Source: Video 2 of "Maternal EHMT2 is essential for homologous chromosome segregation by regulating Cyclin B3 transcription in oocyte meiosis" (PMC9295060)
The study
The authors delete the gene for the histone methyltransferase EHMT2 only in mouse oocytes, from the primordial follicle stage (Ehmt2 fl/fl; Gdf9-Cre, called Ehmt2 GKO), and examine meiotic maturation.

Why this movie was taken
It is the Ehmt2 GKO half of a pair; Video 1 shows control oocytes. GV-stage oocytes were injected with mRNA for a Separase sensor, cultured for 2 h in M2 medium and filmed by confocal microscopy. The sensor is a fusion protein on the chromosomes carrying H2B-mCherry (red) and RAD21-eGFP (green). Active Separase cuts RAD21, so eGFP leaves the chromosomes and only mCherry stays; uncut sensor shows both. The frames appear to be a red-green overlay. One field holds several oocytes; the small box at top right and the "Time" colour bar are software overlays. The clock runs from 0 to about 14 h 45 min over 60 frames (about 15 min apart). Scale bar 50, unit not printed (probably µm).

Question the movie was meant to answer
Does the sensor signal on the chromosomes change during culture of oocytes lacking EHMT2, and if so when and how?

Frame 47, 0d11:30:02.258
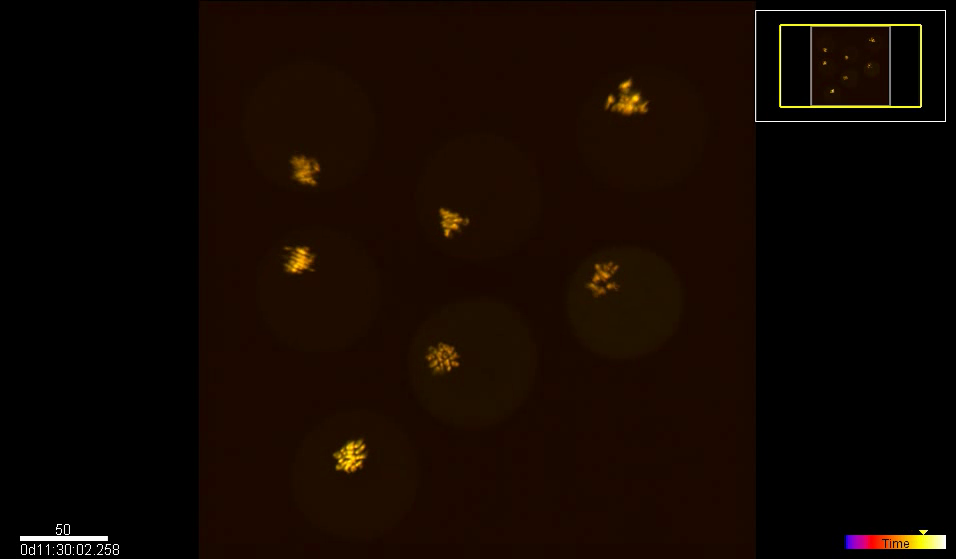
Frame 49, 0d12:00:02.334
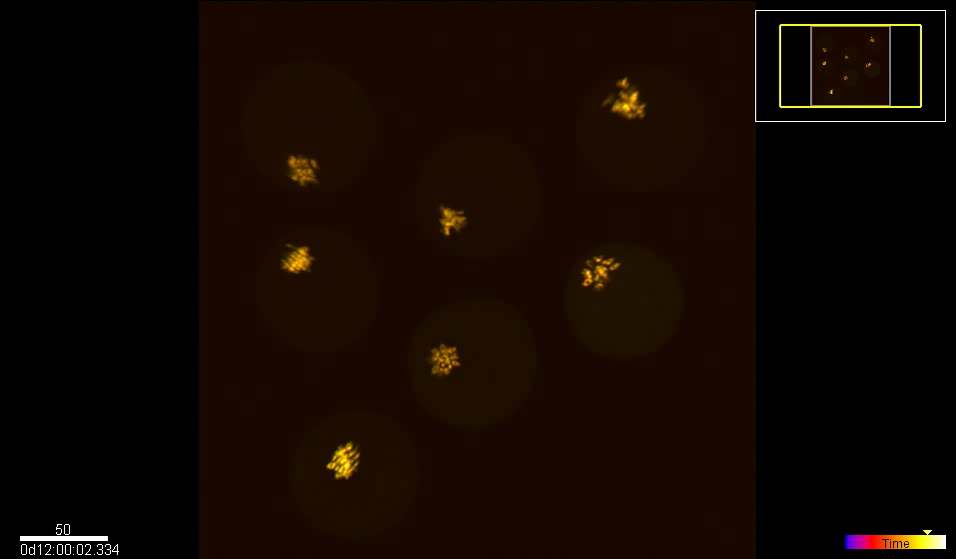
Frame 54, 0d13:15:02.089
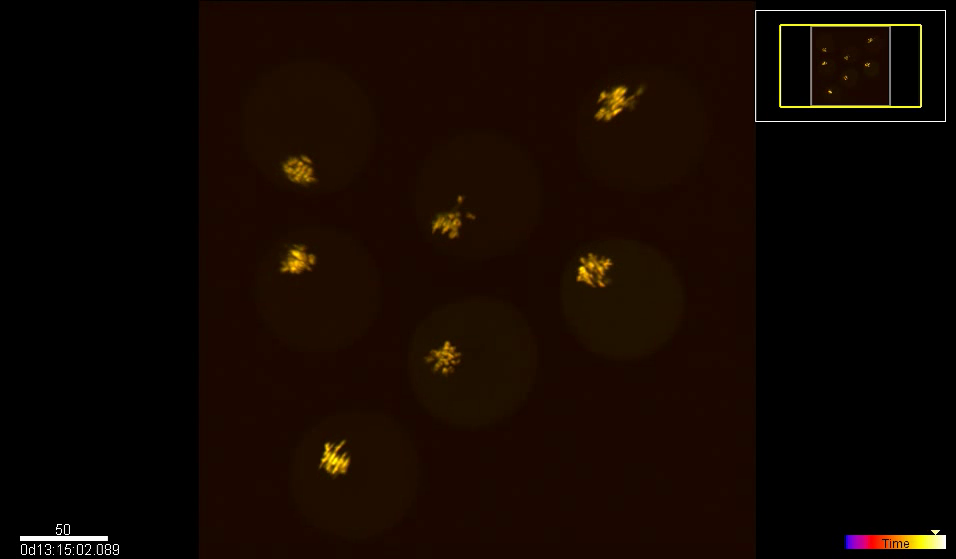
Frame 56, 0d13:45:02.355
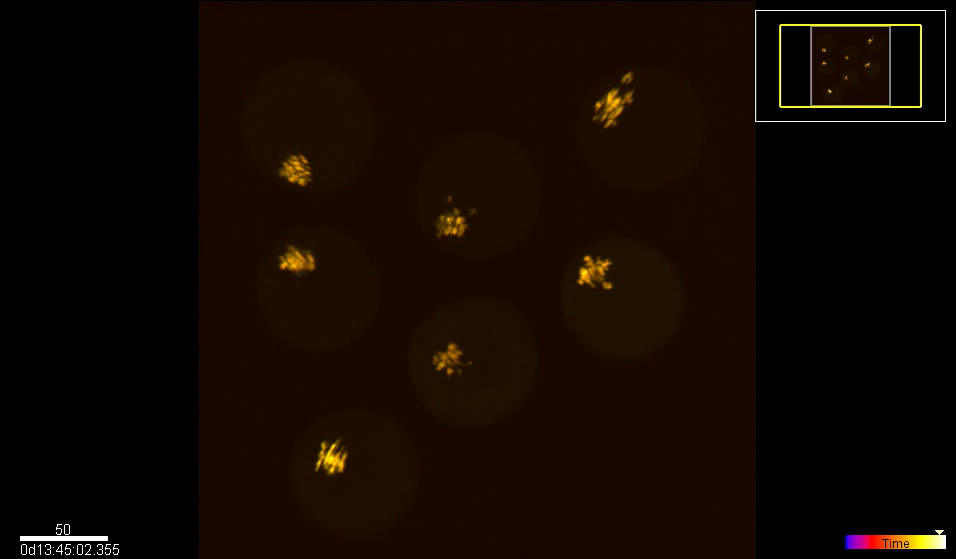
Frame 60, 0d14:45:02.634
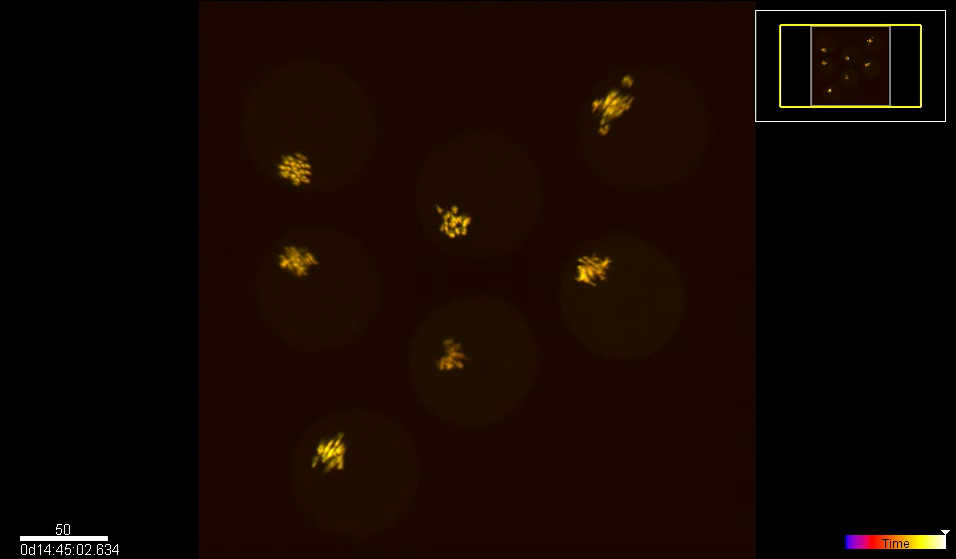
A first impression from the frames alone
Spindles may reach the cell edge lying sideways, with the stretched bivalents running along the cortex instead of toward it. Seen: late in the movie the upper right and lowest oocytes hold elongated, roughly parallel bivalents on a clear slant. By eye, that slant runs roughly across the line from cell centre to chromosome set. The upper left oocyte's displaced set looks end-on, as an even array of separate bodies, so its long axis would also not point at the nearest visible edge. Established: stretched bivalents lie along the spindle axis, and the mouse meiosis I spindle normally migrates along its own axis, so one pole leads toward the cortex. Inference: these spindles may move or drift outward without the radial orientation needed to place one homolog set in a polar body. That could be a defect in positioning, or a late rotation during long arrest. The notes report approach to the edge but not this orientation. Angles are by eye, and depth is hidden.

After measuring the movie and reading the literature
Sideways spindles near oocyte edge occur in controls too
In three of seven mouse eggs lacking EHMT2 the paired chromosomes end up lying along the cell edge rather than pointing at it, but three of eight dividing control eggs start division the same way and then swing round, so the movie gives no sign that the sideways pose is a separate defect.

A meiosis I spindle that is to shed half its homologs into a polar body must end with one pole towards the cortex. The first reader saw late mutant chromosome sets lying sideways at the cell edge and suggested a positioning defect. The decisive test, 3D angles against inhibitor-arrested controls, cannot be run on these movies.

The pixels support part of the observation: 3 of 7 mutant oocytes. Over frames 54-60 the bivalents of the upper right and lowest oocytes lie at 88 and 83 degrees to the line from cell centre to chromosome set; the upper left is at 79 but its short bodies are probably tilted in depth too. The middle left is visibly near radial, and the rightmost and two others have no clear common axis. As a group the angles cannot be told from uniform (p = 0.44). The lowest oocyte turned sideways late: its set shifted within a stationary cell while the bivalent axis held.

The control movie undercuts the interpretation. Eight of ten control oocytes lost the sensor. In 3 of those 8 the first anaphase frame shows the two sets side by side along the cortex, at 81, 71 and 71 degrees, and these were the sets nearest the edge. They then swung towards radial, for example 81-43-12-4 degrees in four frames. A sideways pose is thus compatible with normal division, and its count is like the mutant's (Fisher p = 1.0, low power). Mutants never cleave the sensor, so they never reach the stage of this swing; that this is why they stay sideways is inference.

Published work agrees: untreated oocytes show non-perpendicular meiosis I spindles at anaphase onset, nearer the cortex than perpendicular ones, and in meiosis II parallel parking followed by anaphase rotation is standard. The source's Fig. 3E shows a mutant spindle along the cortex, uncommented; Fig. S1B shows a more pole-first one; Fig. 3B shows oblique sets in both genotypes. Ccnb3 mRNA restores polar bodies in mutants, against an independent orientation block.

Against this reading: the axis measure matched the next anaphase axis within 25 degrees in only 4 of 8 controls, so mutant bivalents and control anaphase axes are not like for like; there is one movie per genotype; and two mutant oocytes turned sideways late, which leaves settling during long arrest open. Two control oocytes that kept the sensor did not settle sideways.

Verdict: partly real, also present in controls, of a kind already described in normal meiosis I; low interest.

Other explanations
1. EHMT2-specific defect in radial spindle placement (about 5%). For: 3 of 7 sideways at the end; five of eight control first-anaphase axes were near radial. Against: 3 of 8 controls sideways; middle left visibly near radial; rescue of polar bodies by Ccnb3 mRNA. Mutants stop before sensor cleavage, so orientation cannot by itself explain the missing polar body (inference).

2. Late settling into a metaphase-II-like parallel pose through long arrest (about 15%; can coexist with the best explanation). For: lowest goes from about 35 to above 80 deg and upper right from 53 to 88 late; parallel parking is normal in metaphase II; Fig. 3E shows one mutant spindle parallel and cortical. Against: middle left does not do it; controls reach the pose by frames 34-46 without long arrest; the two control oocytes that kept the sensor show no stable sideways pose (c6 returned to the centre, c9 wandered 14-86 deg at low coherence). Untested in inhibitor-arrested controls.

3. Chance plus projection as the whole story (about 5%). For: angles not different from uniform, p = 0.44. Against: very steady axes in upper right and lowest (R 0.99), though steadiness in one cell does not exclude a random starting direction.

4. Cell rolling or stage drift. Against: centres stable and the set's direction turned without a matching turn of axis in the lowest oocyte. Out-of-plane roll cannot be excluded.

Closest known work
Nearest: PMC6168559 (opened at passages), mouse meiosis I, untreated oocytes. Same: perpendicular and non-perpendicular spindles at anaphase onset, the latter nearer the cortex. It also cites an earlier claim that parallel metaphase I spindles rotate 90 deg after anaphase, which it considers at odds with pole-first migration. Differs: no EHMT2 loss, no long arrest. What is left as new: only that 3 of 7 arrested Ehmt2 GKO oocytes hold this pose at the end of a 14 h 45 min movie, a small unreplicated count.

PMC8448345 (opened at passages): metaphase II spindles held parallel to cortex, rotating only after anaphase onset; with BI-2536 they stay parallel. Differs: meiosis II.

PMC3179692 (opened at passages): rotation in meiosis II, blocked by myosin II inhibition.

PMC9295060 (source, opened): Fig. 3E shows one such mutant spindle without comment. The mouse Ccnb3 knockout papers did not appear in checks or 32 and were not read.

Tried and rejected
First structure tensor on raw intensity: dominated by the plate outline. Interior contrast-normalised tensor: credible where stretched bivalents are visible, but within 25 deg of the next anaphase axis in only 4 of 8 controls, so controls were scored by anaphase axis. Normal to the set's long axis as a substitute: within 25 deg in only 4 of 8 (errors 54, 89, 30, 80, 16, 4, 10, 14). Whole-cell drift tested by centre fits. Pole-first against sideways displacement: displacement-to-axis angles mixed across cells, not used. A check printed nothing and was rerun as a check. Securin movies carry no chromosome signal.

